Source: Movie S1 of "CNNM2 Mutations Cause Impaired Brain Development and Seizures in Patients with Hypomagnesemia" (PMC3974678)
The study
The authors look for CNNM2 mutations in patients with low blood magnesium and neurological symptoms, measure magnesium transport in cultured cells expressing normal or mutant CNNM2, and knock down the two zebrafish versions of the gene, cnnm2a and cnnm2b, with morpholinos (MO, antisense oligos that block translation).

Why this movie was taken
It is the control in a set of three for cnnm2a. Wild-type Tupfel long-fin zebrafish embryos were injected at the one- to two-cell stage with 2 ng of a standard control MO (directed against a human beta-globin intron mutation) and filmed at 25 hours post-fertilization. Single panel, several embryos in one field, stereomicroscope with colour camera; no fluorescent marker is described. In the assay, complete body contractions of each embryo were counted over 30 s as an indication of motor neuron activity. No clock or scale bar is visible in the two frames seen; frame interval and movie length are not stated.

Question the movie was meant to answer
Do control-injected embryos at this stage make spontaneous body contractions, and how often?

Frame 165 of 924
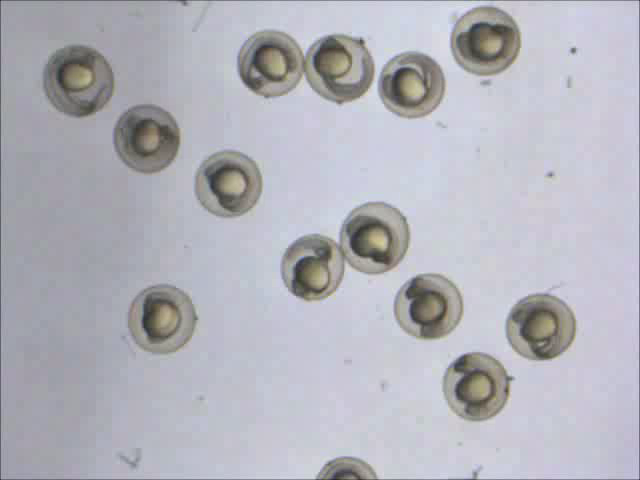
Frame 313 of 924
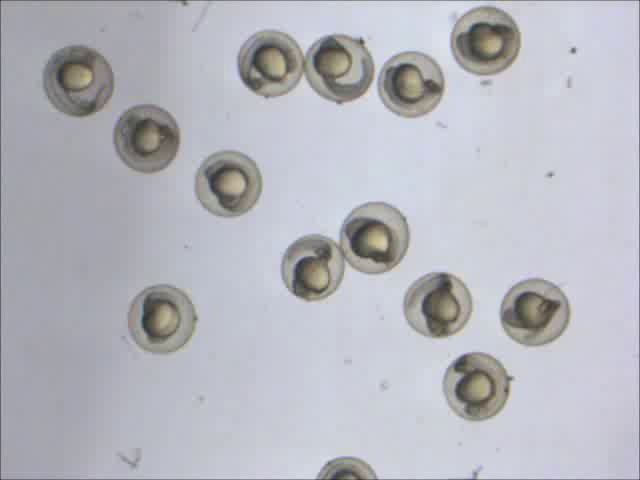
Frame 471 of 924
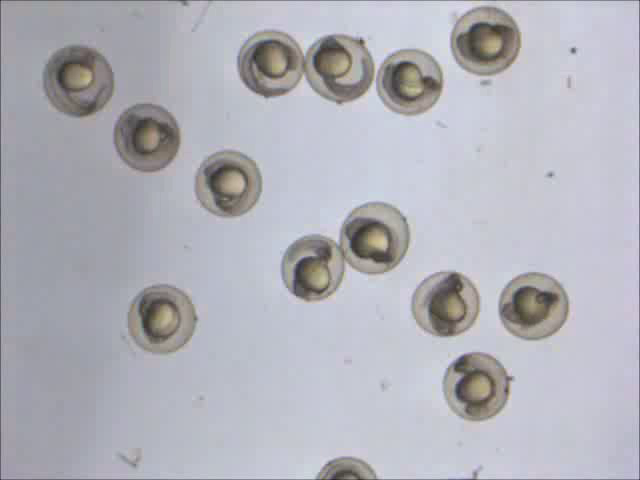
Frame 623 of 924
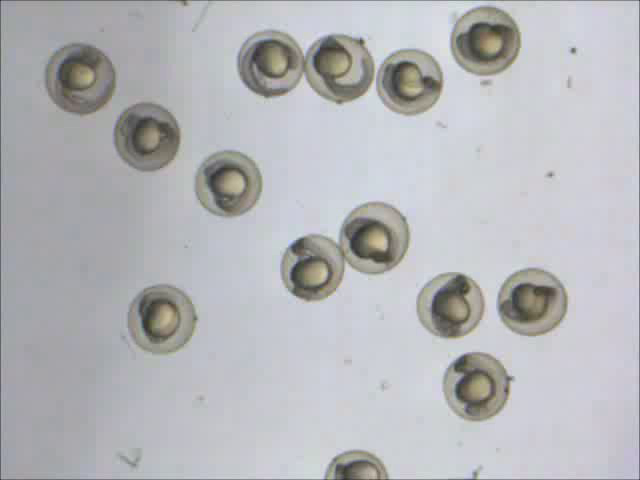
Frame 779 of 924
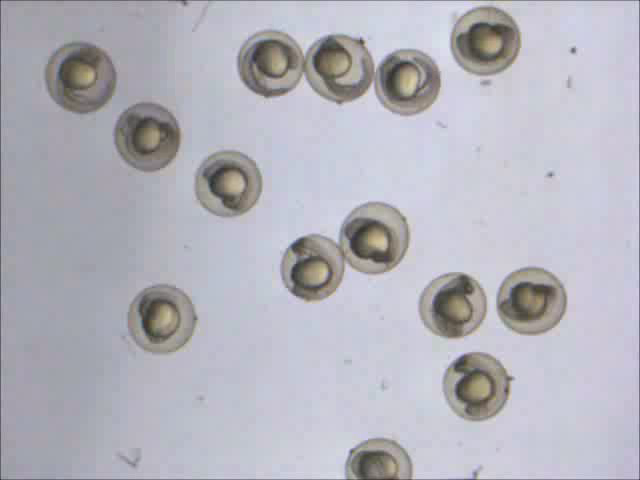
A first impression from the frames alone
One abrupt contraction releases a chorion glide that outlasts it by hundreds of frames. Seen: the kymograph is flat until about frame 270. The embryo then sweeps its body across, its chorion starts to move, and the chorion creeps on with falling speed until it leaves the sampled line near frame 650. Inference: if the movie runs near 30 frames per second, this glide lasts more than 10 s. A millimetre-sized sphere in water should lose its momentum in about a second or less, so stored momentum from the kick is a poor explanation. A driven, overdamped process fits better. The coil may shift the heavy yolk off balance or free the chorion from the dish, and gravity then rolls the embryo and chorion slowly to a new rest position. Brief muscle work would thus set a long passive reorientation of the embryo.

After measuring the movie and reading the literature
Some fish eggs creep on after a twitch
In about half of the brief twitches counted (25 of 54), a day-old zebrafish embryo's whole egg shifted and usually crept on for seconds after the twitch was over; in the two eggs with a usable mark the motion was at least partly a roll, but what drives it was not tested.

What could not be tested comes first: no side view, density or paralysed control exists, so gravity as the driving force is an inference.

At 25 hours a zebrafish embryo lies inside its chorion, a fluid-filled shell resting loosely on the dish, and coils briefly now and then. The first reader noticed one coil that sets the whole egg moving. Tracking confirms it. The egg is still until frame 271, the bend peaks at frames 273-275, and only about 1 of 24.7 px is complete four frames later. Seventy-three percent of the travel comes after the contraction ends, spread over more than 12 s. Debris and still neighbours stay put. Times assume about 30 frames per second, inferred from the frame totals and the 30-s assay.

It is common but not universal. Of 54 isolated brief contractions in six movies, 25 moved the egg more than 3 px and 29 did not. In 16 of the 25, more than half of the travel came over a second after the bend; the typical glide was 90% complete in 5.3 s, so the named egg is at the long end. Controls and knockdowns both show it, so it says nothing about CNNM2.

Momentum should be lost within a fraction of a second. Bending during the glide is at resting level, apart from isolated peaks in three of 25. Is it a roll? Two eggs in Movie S2 carry usable specks; one turned at 0.90 of the rate for rolling without slip, the other at 0.56, so slip is possible. In seven of eight gliding stretches the view of the embryo changed clearly, while 16 still eggs over the same frames kept theirs; the exception had moved only 3.9 px. Turning of the embryo inside its shell could do this too, and the named egg has no speck.

Evidence against a simple picture: speed rises again twice without a bend, two neighbours speed up at about the same time, and one egg drifts with no recent coil. Glide direction follows the embryo's initial shift in 20 of 25 cases, but a few run nearly opposite, and a plain push would predict the same sign. Surface sticking or weak currents probably contribute.

The source paper counts contractions only. Egg shifting by tail coiling is already known to makers of coiling assays (PMC8391278). What remains new is modest: most of the shift comes after the bend, and it is at least partly a roll in two eggs. Practically, whole-egg pixel change may last seconds after a coil and should not be scored as muscle activity.

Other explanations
1. Stored momentum: against, expected to end within about 0.4 s, yet 16/25 glides make over half their travel more than 1 s after the bend. 9/25 do not reach that mark. As main cause 0.03.
2. Further small bends: for, speed rises again at frames 460 and 620 and isolated motion maxima of 3.6-4.0 occur in 3/25; against, interior motion otherwise at baseline. Bends along the line of sight cannot be excluded. 0.08.
3. Currents, dish tilt or jolts: for, #7 and #8 both speed up near frames 440-500, #9 drifts 1.4 px without a contraction, S4 has a shared jolt near frame 75. Against, directions differ, still neighbours and debris stay put, onsets follow each egg's own coil. Main cause 0.07; cause of the re-accelerations 0.3.
4. Rough or sticky contact released stepwise: not a rival for the drive; would explain the uneven decay and the 29/54 contractions without a glide. Untested. 0.5 as contributor.
5. Sliding, with the embryo turning inside the chorion: against, the two specks sit on the chorion and move as on a turning sphere; only two, both in S2, and none on the named egg. 0.2.
6. Elastic or viscous recoil of the embryo within the chorion: could account for the first second (centroid relaxes by about frame 300) but not the following 15 px. 0.05.

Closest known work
Nearest, PMC8391278 (TCMacro; opened by keyword passages). Same: embryos in their chorions change position during recording because of tail coiling; it is suppressed with 0.5% methylcellulose or agarose walls. Left as new, against the passages read: the time course, travel continuing for seconds after the bend, and the rolling marks in two eggs.
PMC8374338 (KNIME workflow; opened by keyword passages): warns that movement of the whole embryo may upset coiling counts; no mechanics in the passages read.
PMC4133173 (cod egg buoyancy; not opened): specific gravity of yolk plus embryo; pelagic eggs, no rolling seen in its abstract.
Eight searches of open titles and abstracts found no paper on passive rolling after a coil; full texts outside these were not searched.

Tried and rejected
Camera drift: rejected with debris patches. Smooth exponential decay: only approximate, rms 1.3 px (#7) and 1.15 px (#8). Centroid shift as a firm predictor of direction: only moderate, 20/25. First count of 30/62 contractions included bouts lasting up to several seconds; narrowed to brief ones, 25/54. Shortening the required quiet time to 2.7 s gives 34/77 glides with shorter t90 (3.8 s), as expected when the next coil cuts the glide off. A bump on S3 #1 was unusable as a marker. The edge embryo at the bottom of the main movie moves after its own contraction near frames 571-591 but is too cropped to track. In S5 #8, frames 221-501, the view hardly changed (0.977) over 3.9 px.

